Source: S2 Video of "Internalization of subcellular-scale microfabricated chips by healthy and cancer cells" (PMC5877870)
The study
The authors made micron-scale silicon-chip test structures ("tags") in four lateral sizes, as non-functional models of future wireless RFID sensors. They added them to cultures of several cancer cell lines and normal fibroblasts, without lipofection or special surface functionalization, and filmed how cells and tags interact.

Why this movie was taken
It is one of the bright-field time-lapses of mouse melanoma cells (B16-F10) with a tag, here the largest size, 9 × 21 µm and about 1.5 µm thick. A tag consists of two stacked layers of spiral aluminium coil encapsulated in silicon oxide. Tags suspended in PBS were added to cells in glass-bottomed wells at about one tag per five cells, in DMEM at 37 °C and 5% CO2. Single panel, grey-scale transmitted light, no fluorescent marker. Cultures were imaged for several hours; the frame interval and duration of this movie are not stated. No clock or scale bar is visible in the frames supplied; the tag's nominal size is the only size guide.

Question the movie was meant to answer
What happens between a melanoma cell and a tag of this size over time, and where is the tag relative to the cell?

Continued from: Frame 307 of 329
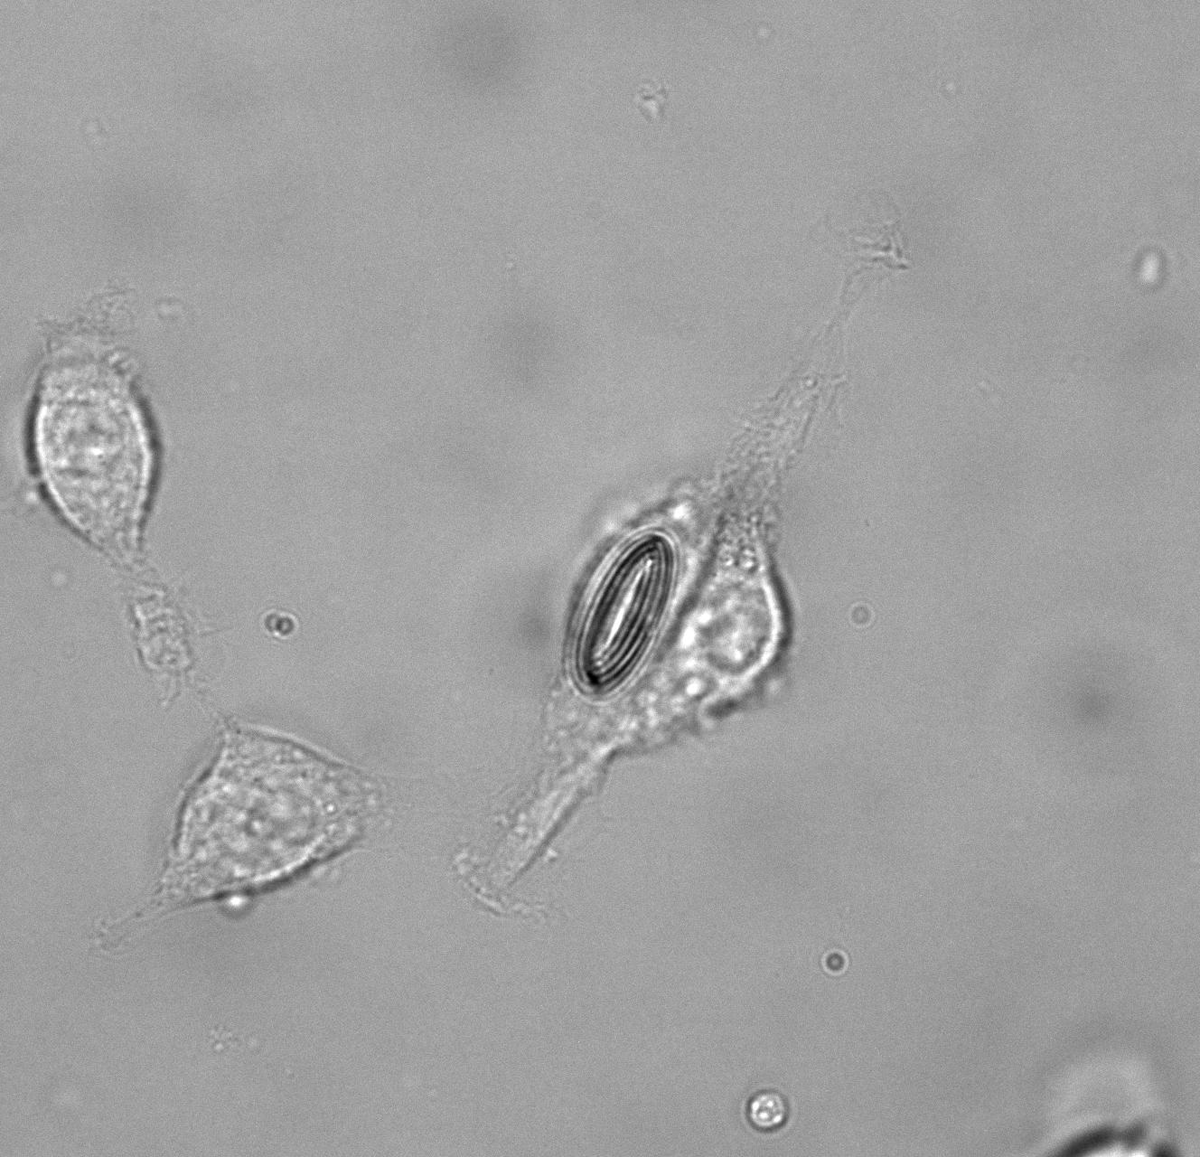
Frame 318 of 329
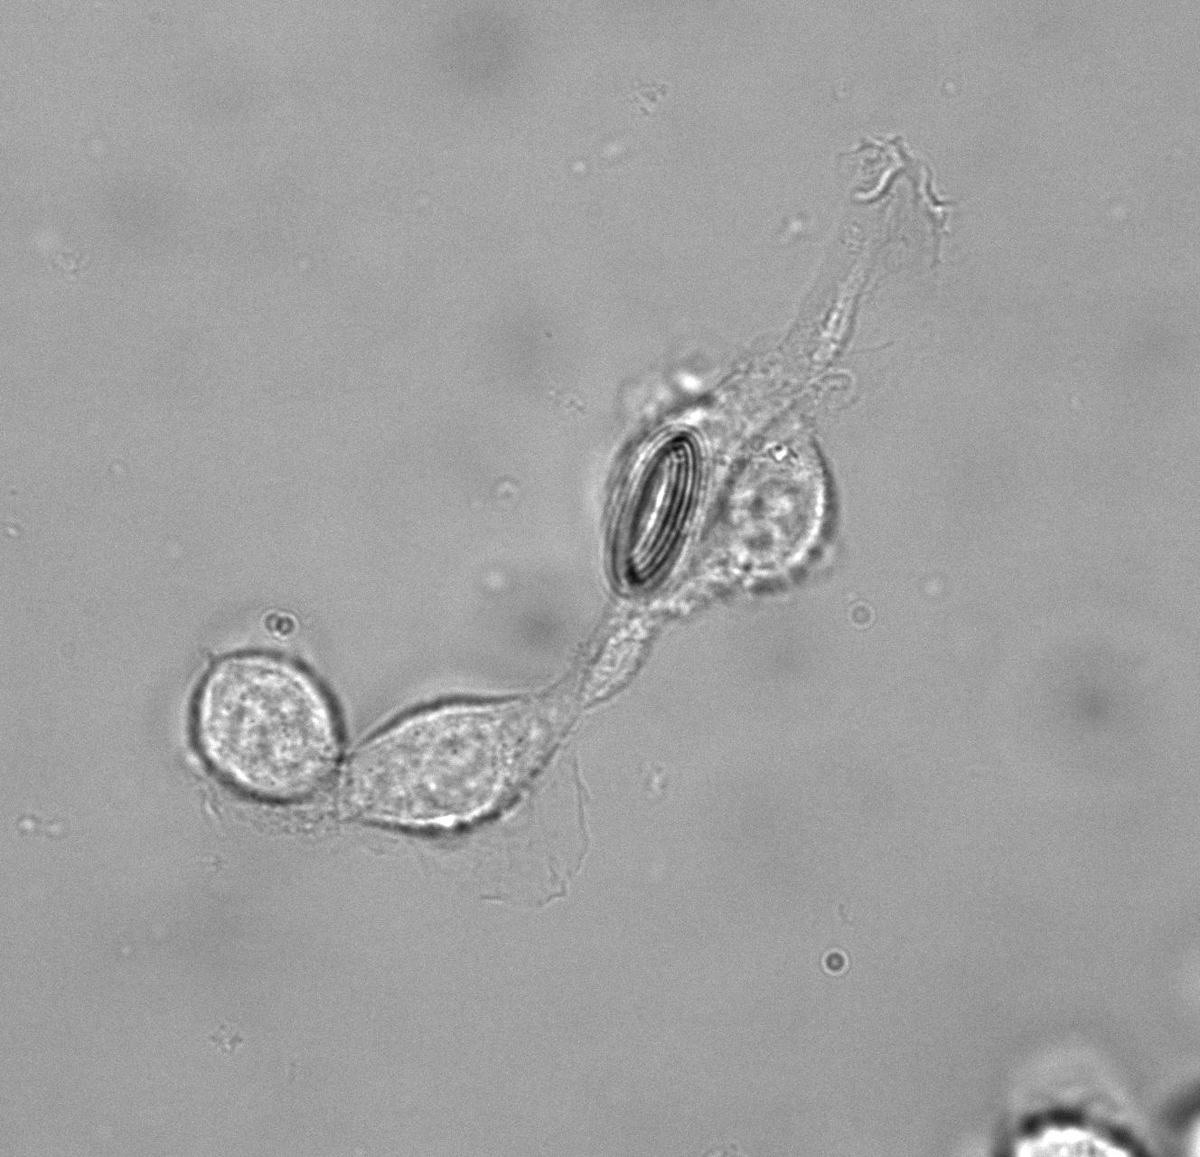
The doublet has shifted as a unit toward its far process, while the tagless pair has closed its gap and reached the doublet. The far process lengthened and splayed into a ruffled tip as the opposite one narrowed to a swollen stalk, so traction at the far end probably pulled both bodies forward, held together by cell–cell adhesion.

The tag first edged back slightly, then moved about 0.7 of its length forward, nearly all late, with almost no net turn. Its profile is slightly narrower, so it has tipped again. The smooth margin still follows its free flank through this pull, which fits engulfment, but a close surface sleeve or cell spread beneath remains possible. Rounded, refractile outgrowths have become prominent on the tagged cell's shoulder, blurred as if raised above the focal plane. They could be upright ruffles or small blebs.

One tagless partner rounded early and was drawn nearly two tag lengths along the shortening strand, probably by actomyosin contraction, although mitotic rounding is possible. The other stretched until its margin met or overlapped the doublet's stalk. That renewed approach weakens my contact-inhibition reading of its earlier withdrawal. Who owns the thin sheet below this contact is unclear.

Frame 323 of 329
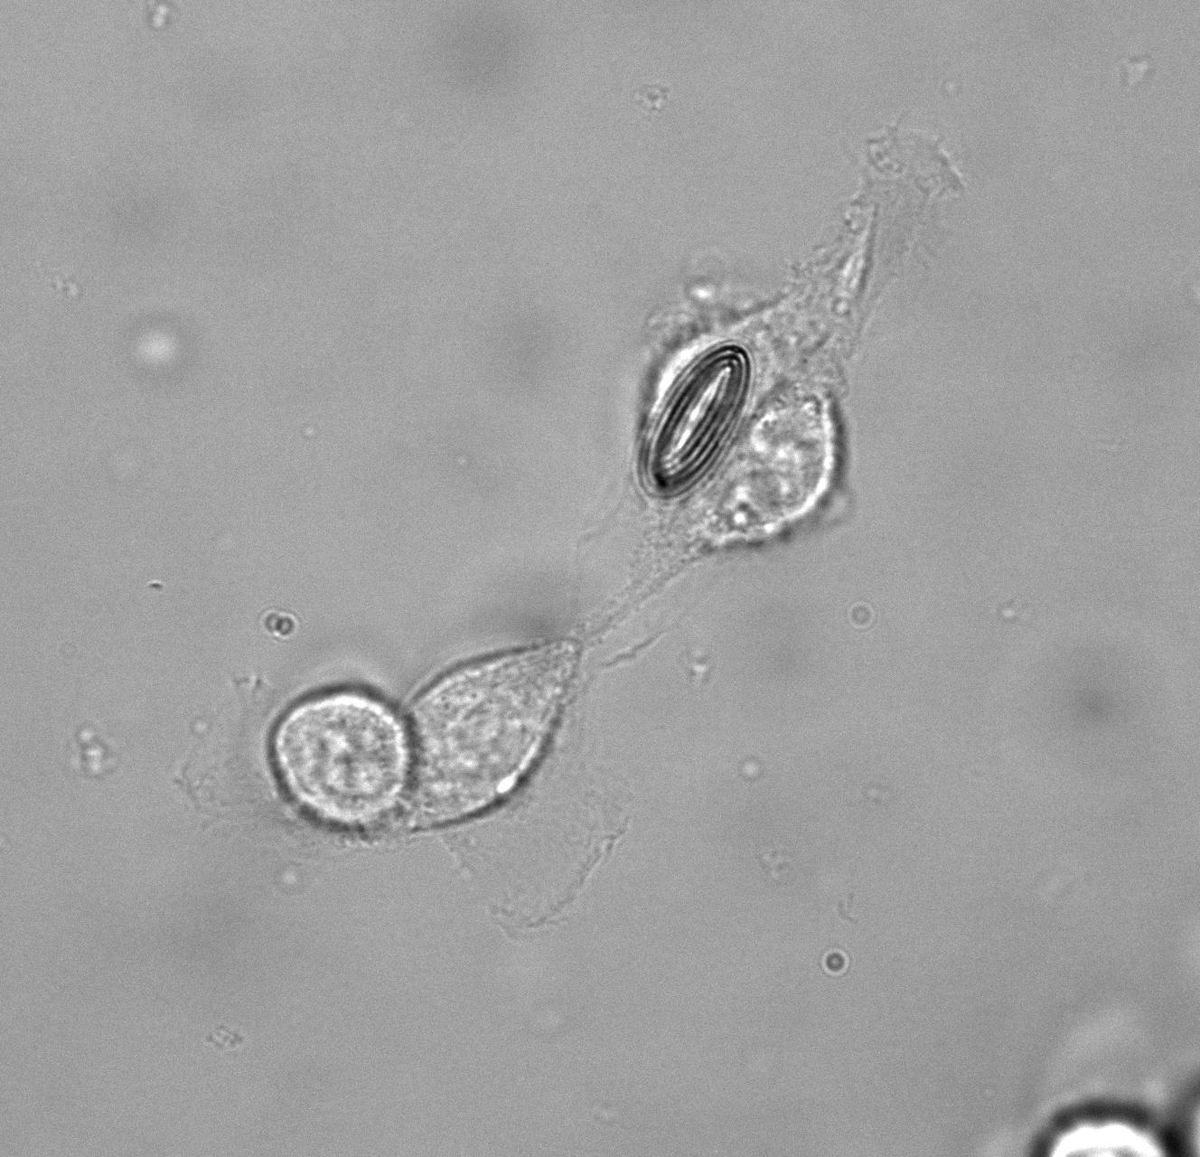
The doublet has pulled itself farther toward its anchored far process, while the tagless pair follows without losing the thin link. The far tip scarcely advanced as both bodies moved toward it, so actomyosin is probably shortening the cells against adhesions there. A side sheet near this process spread briefly, then withdrew. The rear stalk's granular swelling was drawn steadily into the body, leaving a transient thin sheet and now a narrow strand to the neighbour.

The tag moved about 0.6 of its length with the body, mostly early, and turned only about 10°. The smooth margin stayed around its free flank and upper end. This again fits engulfment, without excluding a surface sleeve.

The rounded tagless cell briefly tapered, then rerounded against its partner, with a thin sheet on its outer side. This weakens mitotic rounding and favours contraction against a residual adhesion. The partner became teardrop-shaped; the lower sheet broadened from beneath it and is probably its own lamella.

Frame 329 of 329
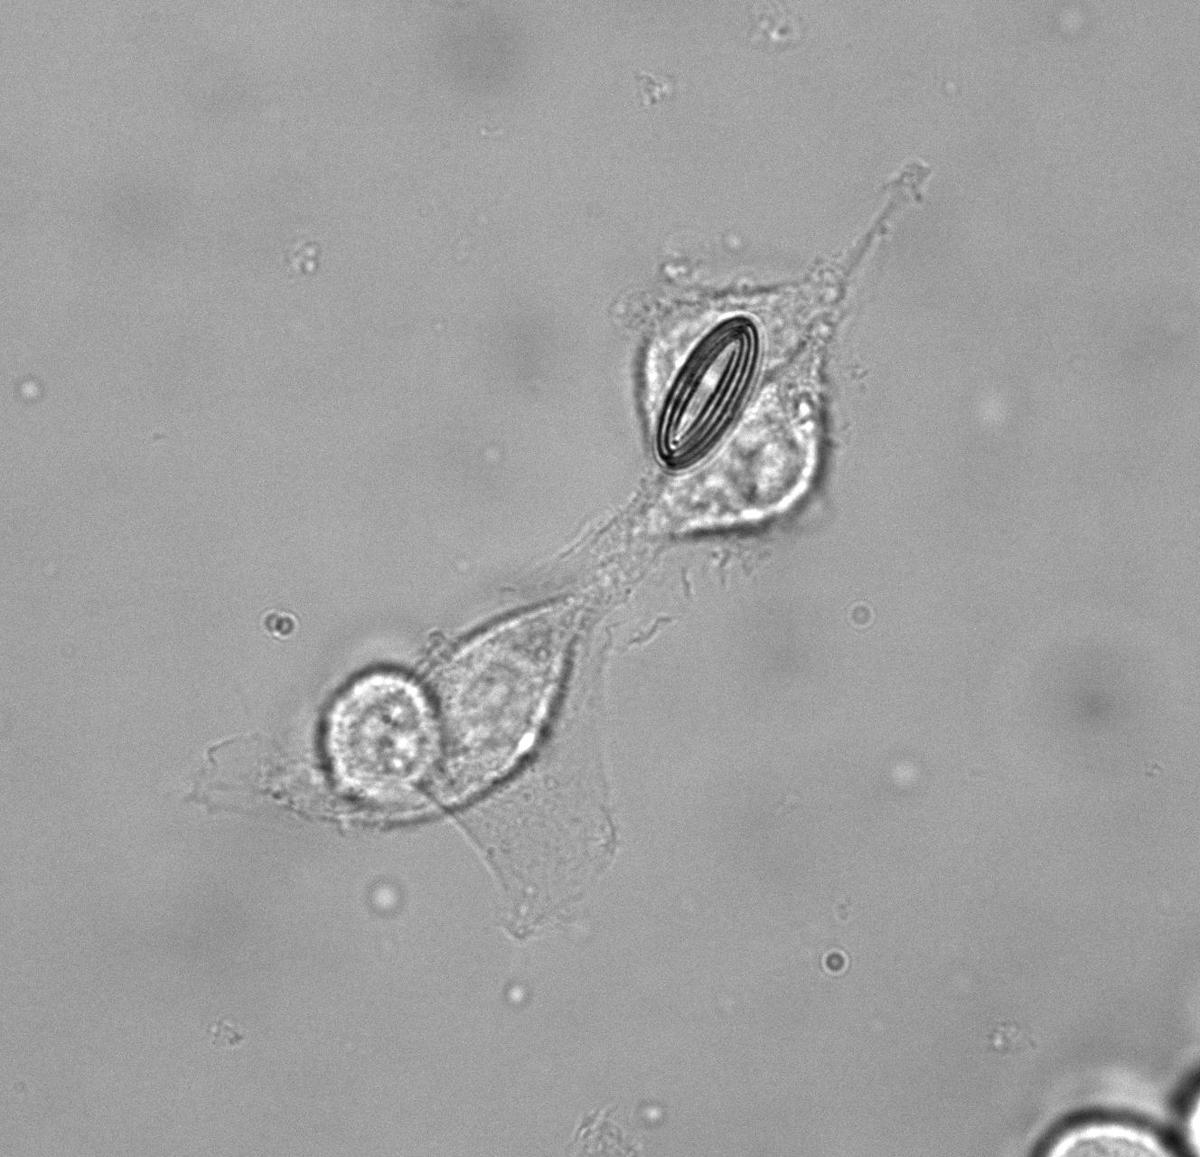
The doublet's advance has nearly stalled while its leading process lost its spread front. That ruffled fan folded steadily into a thin stalk with a small tip, while the tagged cell raised ruffles and broadened along its near shoulder. Actin assembly probably waned at the far end, leaving a tether under tension, which may be why the advance slowed. Behind, short-lived thin sheets filled the gap to the tagless pair, and the strand has become a broader granular bridge; whose cytoplasm it contains is unclear.

The tag moved only about 0.2 of its length, with no net turn. A thick, refractile cell edge now lies farther outside its free flank, which favours enclosure within the cell body over a thin sheet beneath. Its lower end, however, reaches the cell edge. The movie thus ends with stable carriage and probable engulfment; a single bright-field plane cannot prove it.

The rounded tagless cell climbed partly against or over its partner as its outer sheet fanned, then tapered. It shows no visible division.

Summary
B16-F10 cells move by actin-driven protrusion at one or more fronts, adhesion to the substrate, and actomyosin contraction that draws in the rear; these mechanisms are inferred, as nothing is labelled. No clock is given, so times are frame numbers. The cell already held the tag at frame 1, at first as overhanging cargo. Around frames 59–62 most of the tag stuck out from the cell; by frame 76 ruffles had spread around its free end and the body had drawn in around it. Until about frame 250 the cell repeatedly built, lost and rebuilt fronts, with reversals near frames 29, 44, 76, 183 and 216. Slow competition between opposing sheets often ended in a fast retraction, which produced many of the tag's largest movements. The tag followed the cell body, not individual protrusions, swivelling and sometimes tilting. Around frames 244–247 the cell met a tagless neighbour. They became a compact doublet by frame 279, turned and slid along their border to frame 307, then moved as a unit. A tagless pair reached them around frame 318. The tagged cell remained motile to the end, with no visible lysis or division; rounded outgrowths on its shoulder after about frame 304 could be ruffles or small blebs.

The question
The movie clearly shows lasting association and transport: the tag stays with one cell from frame 1 to 329 and follows its reversals. First contact was not captured, but uptake may have been. At frames 29 and 59–62 much of the tag overhung the cell with no visible cytoplasm. Between about 62 and 76 it swung flat, ruffles spread along its far flank and around its free end, and cytoplasm came to lie beyond it on all sides. It was never again seen projecting so far from the cell. Margins also lay outside its flank near frames 147–166 and from 279 onward, including while it was tipped and turned in the doublet. Engulfment is therefore the most likely reading. It is not proven, because a flat tag on top of a spread cell looks the same, and at frame 329 the tag also lies along the border with the neighbour and one end reaches the cell edge. Its position at the cell's rim near frames 85, 183 and 216 does not count strongly against uptake: a tag of this size described as inside another melanoma cell (S5 Video) also lies at the rim. For smaller chips in HeLa cells, optical images alone could not settle inside from outside, and electron microscopy with ion-beam milling was needed (PMC7279308).

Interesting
1. The tagged cell switched fronts often, usually after opposing sheets competed. This could reflect limited actin-assembly capacity or membrane tension, which in neutrophils suppresses secondary fronts (PMC4900667). I am confident of the switching, but not that the tag affects it, because a tagless neighbour also reversed. Tracking many cells with and without tags, with Rac and myosin reporters, would test this.

2. The tag was steeply tipped and overhanging just before ruffles spread around it, then stayed nearly flat for about a hundred frames, and tipped again when the cell rounded against its neighbour. Levelling may mark the change from surface attachment to enclosure, and later tilting may report how thick the cell is. The sequence is clear; its meaning is a guess. Confocal stacks with a membrane dye, an actin reporter and a membrane-impermeant tag label would show when enclosure happens, and blocking actin assembly should stop it.

3. Contact led to a persistent doublet with outward protrusions, not separation, and a tagless pair also rotated. Cell–cell adhesion may outweigh contact inhibition here. I am fairly sure of the cohesion but unsure of the molecules: in neural crest, switching from E- to N-cadherin promotes contact inhibition (PMC4552721), so which cadherin these cells use matters. The tagless pair may also be recent sister cells, which would make it an imperfect control. Junction imaging and separate E- and N-cadherin blocking, in pairs of known lineage with and without tags, would test this.

